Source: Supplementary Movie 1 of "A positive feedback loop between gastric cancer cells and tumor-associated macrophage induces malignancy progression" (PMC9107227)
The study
The authors examine signalling between macrophages and gastric cancer cells, including the chemokine CXCL8 and its receptors CXCR1/2, using cultured cells, mice and patient tissue.

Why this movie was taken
It is part of the tests of CXCL8 on cancer cell behaviour. Human gastric cancer cells were seeded on Matrigel-coated six-well plates and filmed by phase contrast, with no fluorescent marker. The line is HGC-27 or NUGC3; the file does not say which. Three panels are labelled in red: top left, Ctrl (control); top right, CXCL8 (recombinant human CXCL8, 50 ng/ml); bottom left, CXCL8+Repertaxin (CXCL8 plus a CXCR1/2 inhibitor, 50 µg/ml). The bottom right is empty. The methods give one image every 10 min for 48 h, which fits the 289 frames. No clock or scale bar is seen in the first and last frames.

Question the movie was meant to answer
Does cell movement differ between control, CXCL8, and CXCL8 plus repertaxin?

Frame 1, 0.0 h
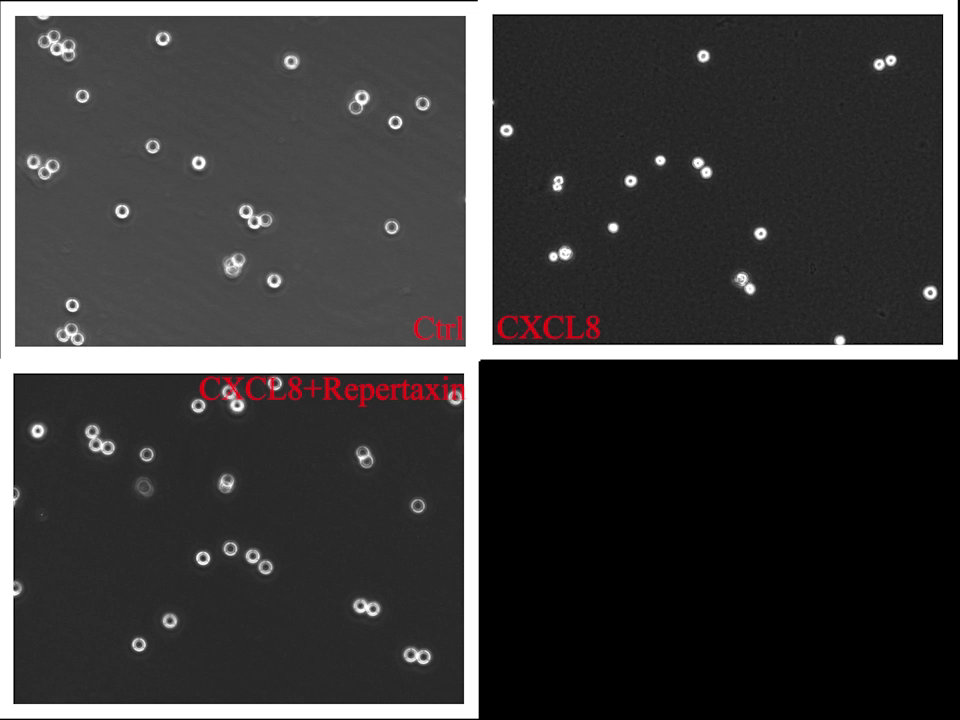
These are human gastric cancer cells newly settled on Matrigel, a basement-membrane gel rich in laminin and collagen IV. To crawl on it, a cell must grip the matrix through integrins, push out an actin-driven protrusion, pull its body forward by myosin contraction and release its rear. CXCL8, a chemokine that macrophages and tumour cells can secrete, binds the G-protein-coupled receptors CXCR1 and CXCR2. In other cells, these signal through Gi, PI3K and Rac to actin, speeding protrusion and movement. Repertaxin blocks both receptors allosterically, so the third condition asks whether any CXCL8 effect depends on them. Because CXCL8 is in the medium, probably without a gradient, the test is of general motility rather than directed chemotaxis.

At the start, nearly all cells in all three conditions are round and phase-bright, without clear lamellae or tails, as expected of cells that have barely attached and whose cortical tension still outweighs adhesion. They sit singly or in twos to fives, which may be incomplete dissociation, chance contact or recent division. The CXCL8 field holds fewer cells, which look smaller, but focus and contrast differ between panels, so this is not evidence of a drug effect. No condition is yet visibly polarised.

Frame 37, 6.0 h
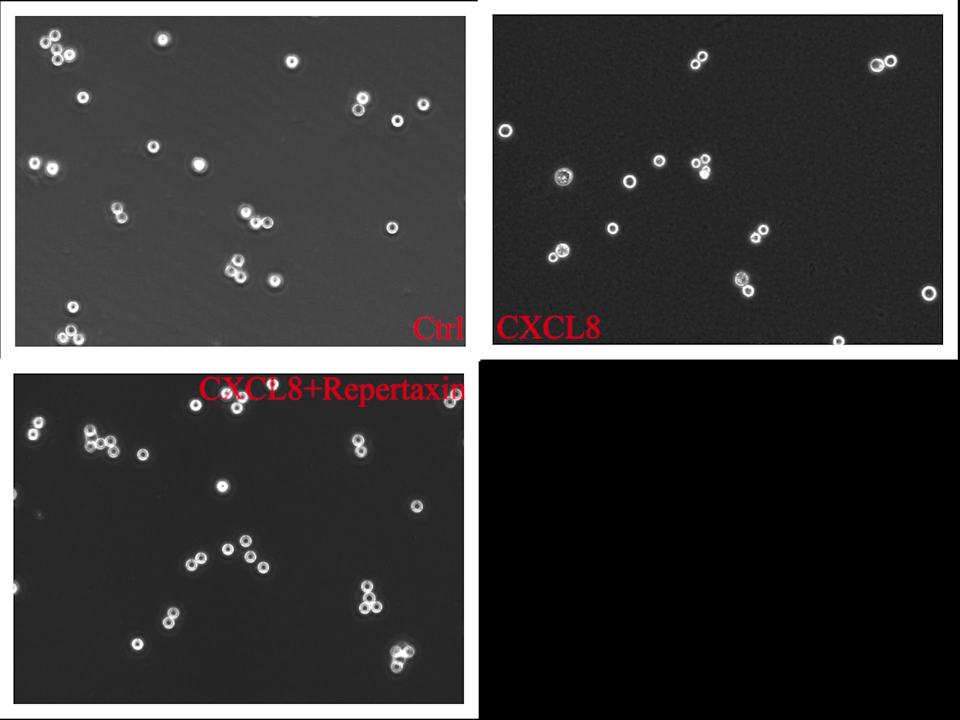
The cells are dividing rather than crawling, but some divisions do not hold. In all three conditions single cells become touching pairs in place. With repertaxin two have doubled by 2 h, and a lower pair becomes a four-cell group between 3 and 5 h. With CXCL8 one cell has doubled by 3 h and another by 5 h, each giving two smaller cells, as expected when cytokinesis splits one volume. Doublings look more frequent with repertaxin, but such small, unsynchronised fields cannot show a drug effect.

Other pairs go back to one body. A control cell divides near 2 h, yet its two daughters are a single round cell again by 5 h, about as wide as their mother. In the CXCL8 field a two-lobed cell rounds up within 20 min and then slowly swells and turns granular; with repertaxin an overlapping pair also becomes one body by 20 min. Regaining the mother's width fits furrow regression or fusion better than stacking, in which the outline stays as narrow as one daughter. Nuclei cannot be seen, so binucleation is a guess. In normal fibroblasts, final abscission needs integrin adhesion (PMC5058720).

Most cells shift by only about a diameter, without lamellae or tails. Roundness lasting 6 h suggests weak integrin engagement or high cortical tension, not just recent seeding. No CXCL8-driven motility is visible yet.

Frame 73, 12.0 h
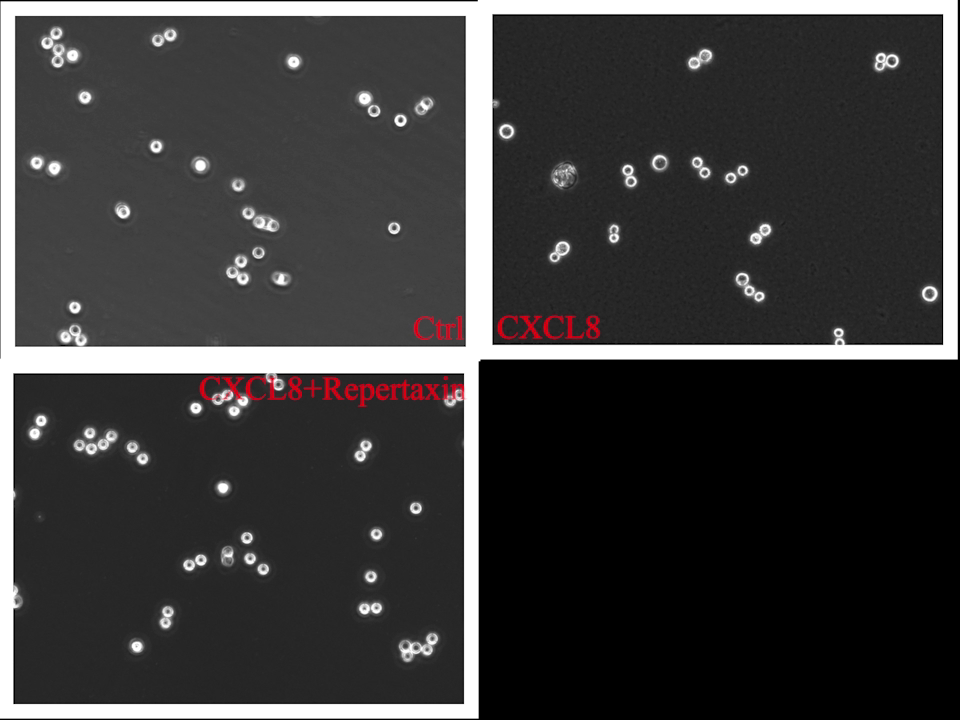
Division continues in all three conditions, but small groups are now also coming apart, so the idea that daughters simply stay put weakens. With CXCL8, several single cells become pairs, and a tight four-cell cluster opens from about 7 h into two separate pairs. With repertaxin, a similar cluster loosens: its top cell moves roughly four diameters away, faster after 10 h, while its neighbours hardly move, which rules out stage drift. Another cell leaves a cluster to touch a lone neighbour. In controls too, one cell leaves its group.

These cells move while still round, without visible lamellae. Weak adhesion, with blebbing or cortical contraction, could drive this, but passive rolling is also possible. Escape despite receptor blockade shows no CXCL8 advantage yet.

Granularity alone does not mean death: two granular cells with CXCL8 regain smooth outlines, and another gives way to two small cells. The large granular body swells further, which still suggests degeneration.

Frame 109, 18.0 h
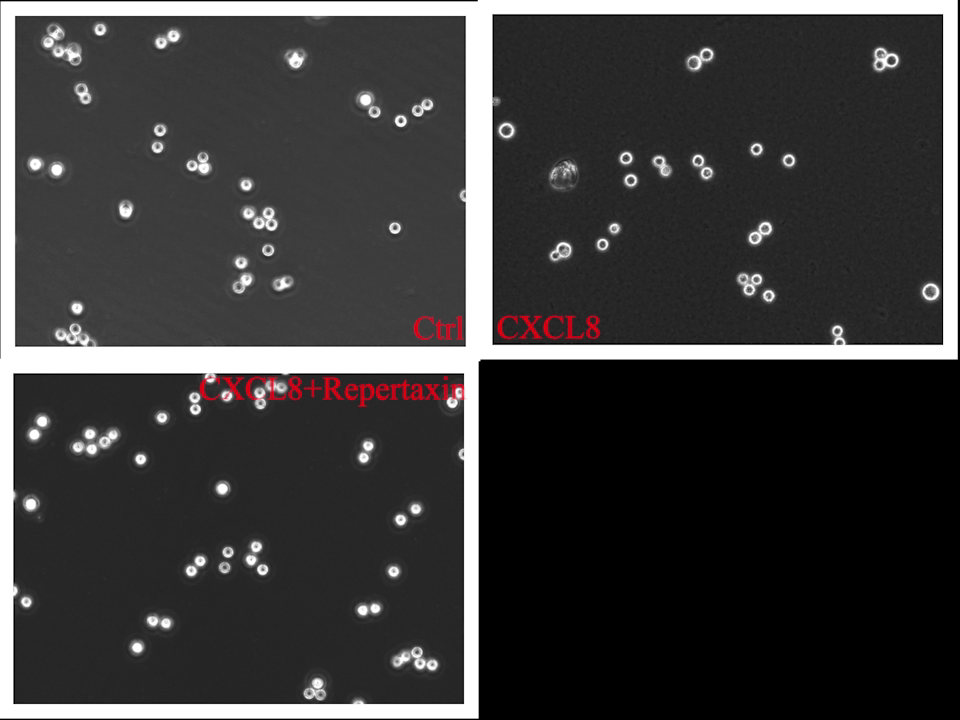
Division and separation now alternate in all three conditions. In controls, two single cells become pairs by 15 h. A large bright cell, alone since the start, breaks into a knot of three or four overlapping lobes near 14 h; by 18 h this has sorted into two small cells and one larger one. Several lobes appearing at once suggests multipolar division with incomplete separation, though two stacked cells dividing together could look similar. With CXCL8, one cell of a trio has divided by 13 h and another cell divides by 18 h.

Movement is clearer too. With CXCL8, one pair travels together, then parts after 16 h, and two others open up. With repertaxin, one cell leaves its nearly stationary partner by about four diameters, while another moves beside a lone neighbour and stays. Such selective movement favours active motility over bulk flow, but the cells remain round, so weak grip with cortical contraction is still a guess. Receptor blockade has not visibly stopped them.

The large granular CXCL8 body changes shape without clear further swelling or daughters, still suggesting degeneration.

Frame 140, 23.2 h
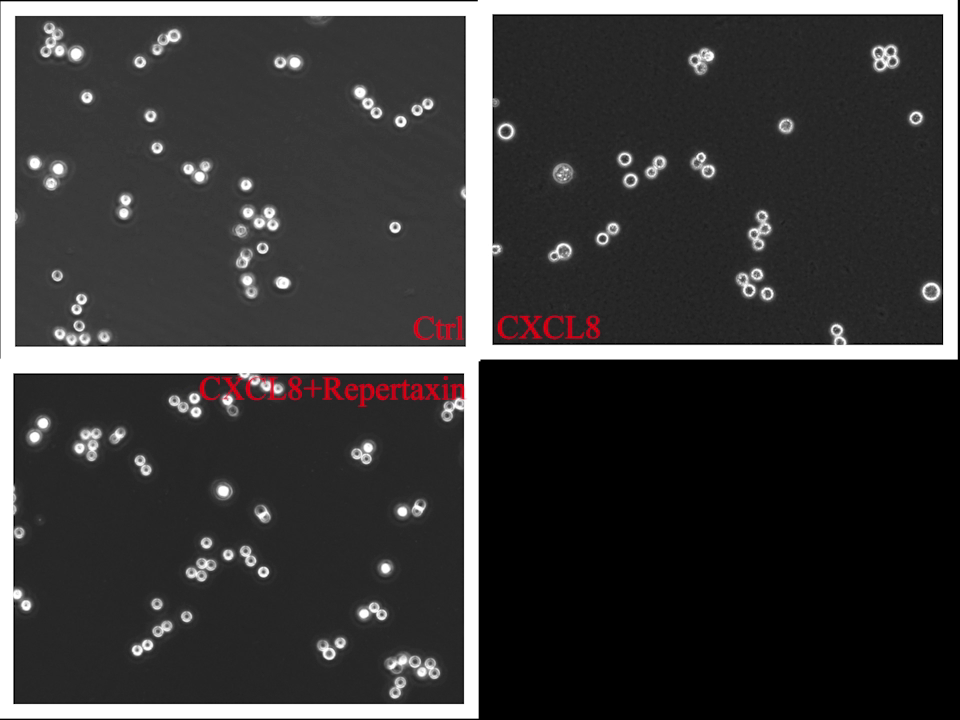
Proliferation now dominates, and some large cells divide abnormally. With repertaxin, both cells of one pair divide by 18.8 h, as expected of sisters that keep similar cell-cycle timing, and their four daughters open into a loose chain. A large bright repertaxin cell, single until 20.8 h, divides into two. Another cell leaves its cluster by 19.7 h and gives way to a pair by 21.5 h, so moving away and dividing can follow closely. CXCL8 cells divide too: a trio becomes four. In controls, the cell whose daughters merged at 5 h has since enlarged; at 18.2 h it splits into a four-lobed rosette, which settles by 18.7 h into one large and one small cell. That is what a doubled cell entering a multipolar division would probably do.

Stacking also occurs: a control pair that has overlapped since 11 h lies side by side again by 21 h without dividing.

The CXCL8 field holds the longest journey yet: one round cell travels about ten diameters in one general direction while most neighbours stay put. Persistent motility is likely, though one weakly attached cell cannot establish a chemokine effect, and a control cell also leaves its group.

The large granular CXCL8 body contracts abruptly between 18.5 and 18.7 h into a compact granular sphere. This weakens my reading of progressive degeneration; a living cell re-rounding is possible.

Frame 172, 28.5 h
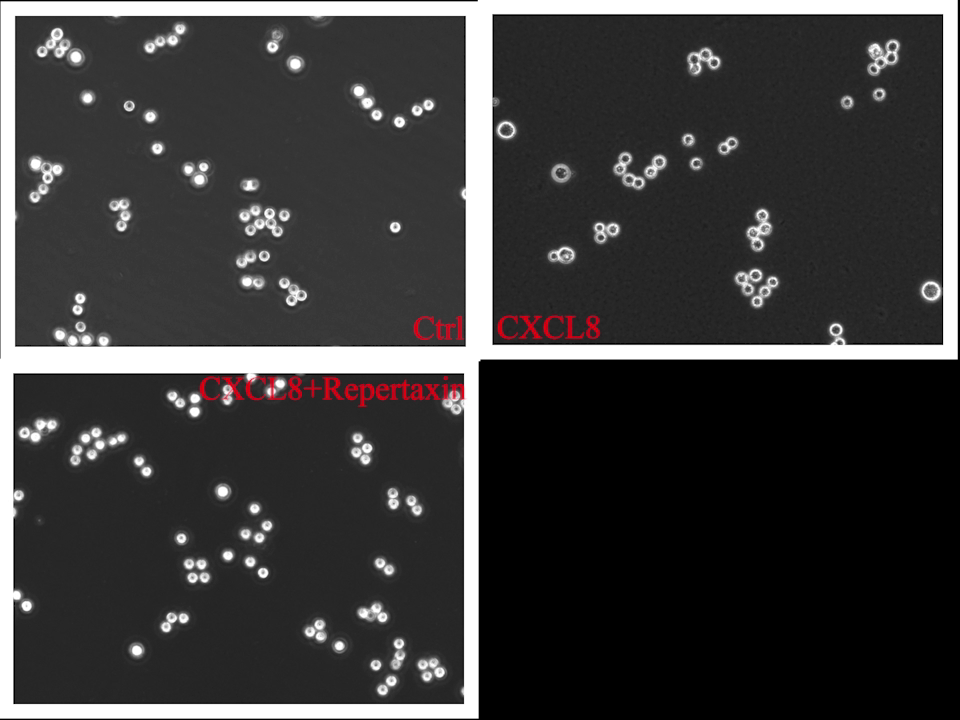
Cell-cycle progression is driving growth in all three conditions. With CXCL8, two neighbouring single cells each become a pair by 25.8 h, then close up with an adjacent pair into a chain. A granular single cell also becomes a pair by 25.8 h. This pair travels about four or five diameters together before separating by 27.8 h, so daughters can move soon after division. With repertaxin, several cells double, and one round cell travels about five diameters, so receptor blockade still has not abolished movement. No lamellae form, leaving the propulsion mechanism uncertain.

The two daughters of the large repertaxin cell that divided near 21 h become one bright body again by 24.5 h, which then stays put. It is about as wide as the mother and about 1.2 times as wide as either sister. That conserves volume, so late furrow regression or sister fusion fits better than stacking. In controls, two cells that have overlapped for many hours give way to four by 28.3 h, as a stacked pair dividing together would. A different large control cell breaks into at least three lobes near 26 h, again like a multipolar division.

The large CXCL8 sphere becomes less granular and stays intact, further weakening my degeneration reading; a living but non-dividing cell is now plausible.

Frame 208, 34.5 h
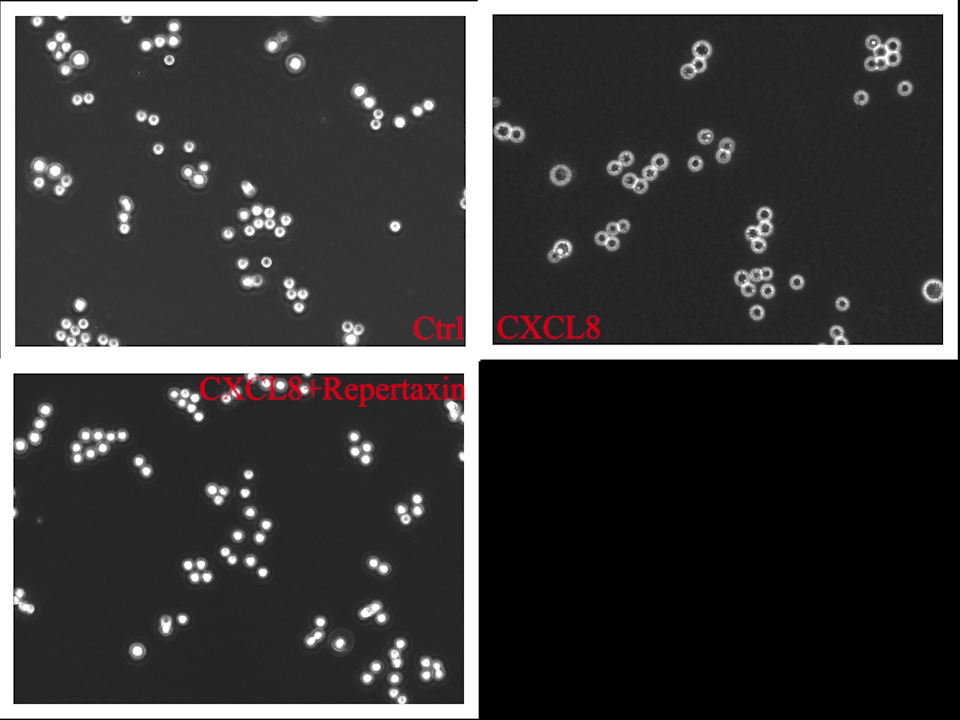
Round cells are dividing, climbing over one another and sometimes merging, so these must be told apart. Two touching cells become one larger body by 33.5 h in a control group and in a CXCL8 quartet; with repertaxin, another pair overlaps. A control pair that overlaps near 33 h is side by side again by 34.2 h, so that one was only stacked. The repertaxin body re-formed from two sisters at 24.5 h stays single and in place throughout.

A different large repertaxin cell, single since the first 20 min, breaks up at 33.0 h and by 34 h is one larger and two smaller cells. A neighbour that had arrived beside it stays distinct, and a new pair lies nearby. Three unequal products again suggest a multipolar or incomplete division of a doubled cell, with nuclei unseen.

Division continues everywhere: a large CXCL8 cell becomes a pair by 29.5 h, a CXCL8 trio becomes four, and a control single becomes a pair by 31.5 h.

Short-range movement also persists: single cells travel roughly two to four diameters in every condition, including with repertaxin. No lamellae appear, and no CXCL8 advantage is evident. The CXCL8 cells' broader rims probably reflect focus rather than growth. The large CXCL8 sphere remains intact and undivided.

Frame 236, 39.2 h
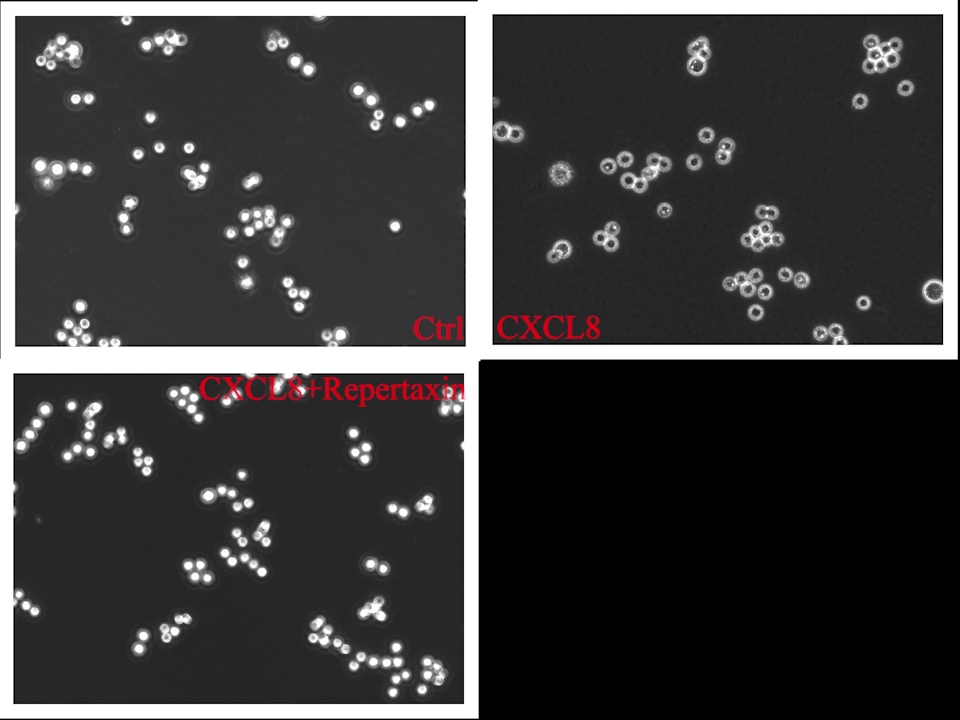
Repeated cell cycles are now enlarging whole clusters. With CXCL8, a four-cell column becomes a group of about eight, most simply explained by near-synchronous divisions. With repertaxin, a pair becomes three by 37.7 h and four by 39.2 h, as sisters dividing slightly apart would.

The large cells divide differently. The repertaxin body re-formed from two sisters at 24.5 h breaks into at least three lobes at 36.7 h and settles into two large cells by 38.0 h. In controls, the large cell that made a rosette at 18.2 h makes another at 35.0 h and resolves into two large cells by about 37.5 h. Several lobes condensing into fewer cells probably mean furrows that start and then regress, which would keep these lineages polyploid. In heat-stressed gastric cancer cells, cells formed by cytokinesis failure or fusion also divide multipolarly more often than bipolarly (PMC6721694). Two daughters of the central repertaxin cell also merge into one large body by 35.3 h, which persists.

Crowded clusters also disperse. A repertaxin group opens abruptly between 37.7 and 38.3 h, perhaps because division and contraction break weak contacts. One CXCL8 cell leaves a quartet by 36.0 h, and a control pair separates. The cells still show no lamellae, and CXCL8 gives no clear advantage.

The large CXCL8 sphere is granular and ragged again at 39.2 h, reopening degeneration, though mitotic blebbing is also possible.

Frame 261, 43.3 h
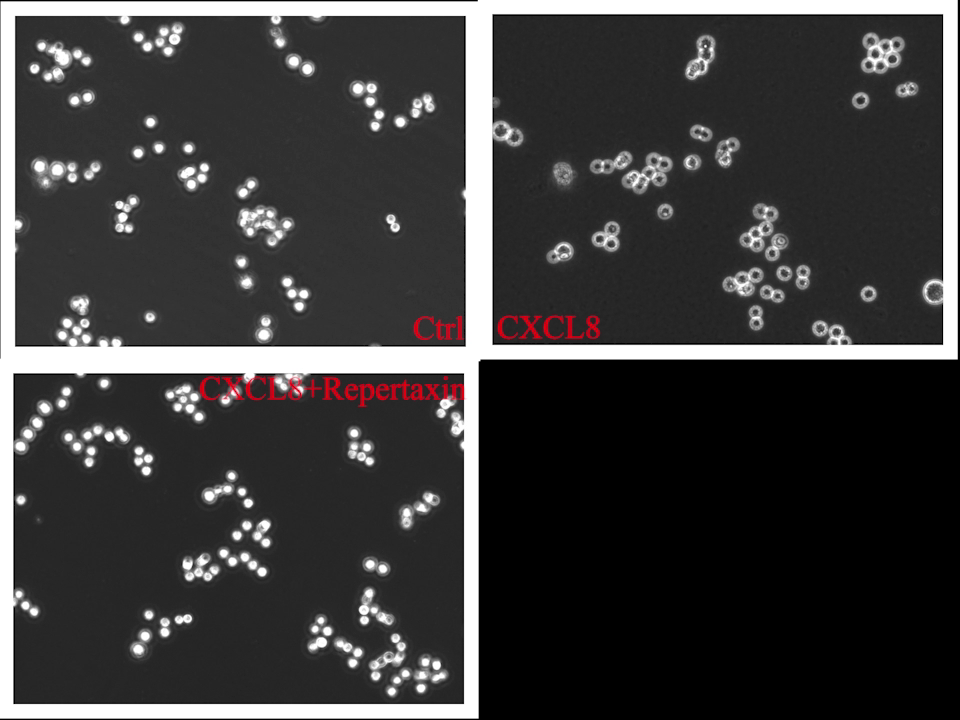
Near-synchronous division is again enlarging clusters. With repertaxin, a compact four-cell group starts dividing by 39.8 h and has about eight cells by 42.0 h, and another quartet reaches about six. With CXCL8, single cells become pairs by 40.5, 42.0 and 43.3 h, and an isolated control cell doubles by 40.5 h. A large CXCL8 body formed when two cells merged turns lobed near 42 h, as merged cells in the other fields have done. Receptor blockade still does not hold cells back from mitosis.

The strongest movement is now in controls, so CXCL8 is not needed for long journeys. A small cell leaves a trio near 40.7 h and covers about ten diameters by 43.3 h. The remaining large and small cell travel together for about six, moving up to touch a quartet and then away again. Both end up displaced in the same general direction while nearby groups stay put, so flow carrying loosely attached cells remains possible, although the pair's detour fits poorly with a steady current. Protrusions remain absent.

The granular CXCL8 body fades and loses its bright rim without daughters over four hours. Its earlier granular phase lasted far longer and ended in a smooth, rounded cell, so this cannot yet be called degeneration; a second stalled mitosis is a competing guess.

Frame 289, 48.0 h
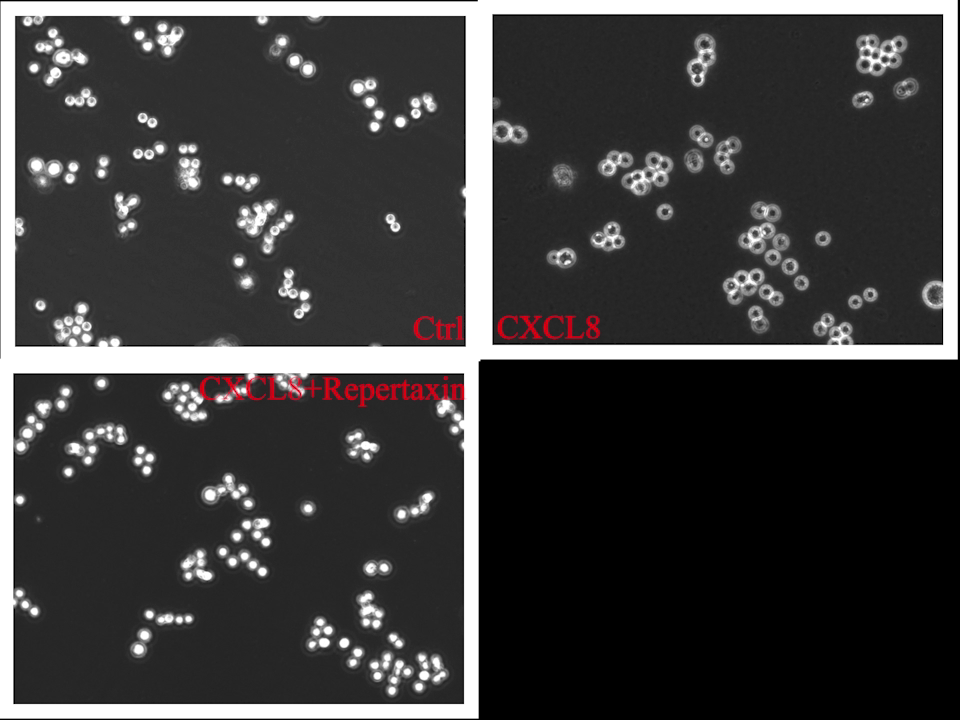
The cells end the film still proliferating as loosely held round cells. In controls, one pair rounds together and becomes a row of four by 46.5 h, and a quartet begins dividing by 47.2 h. With CXCL8, two single cells become pairs by 44.8 h and a trio becomes four. With repertaxin, a group of about six also enlarges, so receptor blockade does not arrest the cell cycle.

Movement remains sporadic. One repertaxin cell leaves its chain by 46.5 h and travels seven or eight diameters by 48 h, while its former neighbours stay nearby. The longest clear CXCL8 move is only about three. A control cell drifts toward a cluster, but its identity is uncertain after 47.2 h.

The granular CXCL8 body stays faded and undivided; after nearly nine granular hours, death and a prolonged failed mitosis both remain open. Over 48 h no lamellae appear, so weak grip on the Matrigel probably limits crawling. Tracked cells give no CXCL8 advantage: in every condition nine out of ten tracked 3 h intervals cover less than about one diameter. A modest effect could still hide in single fields.

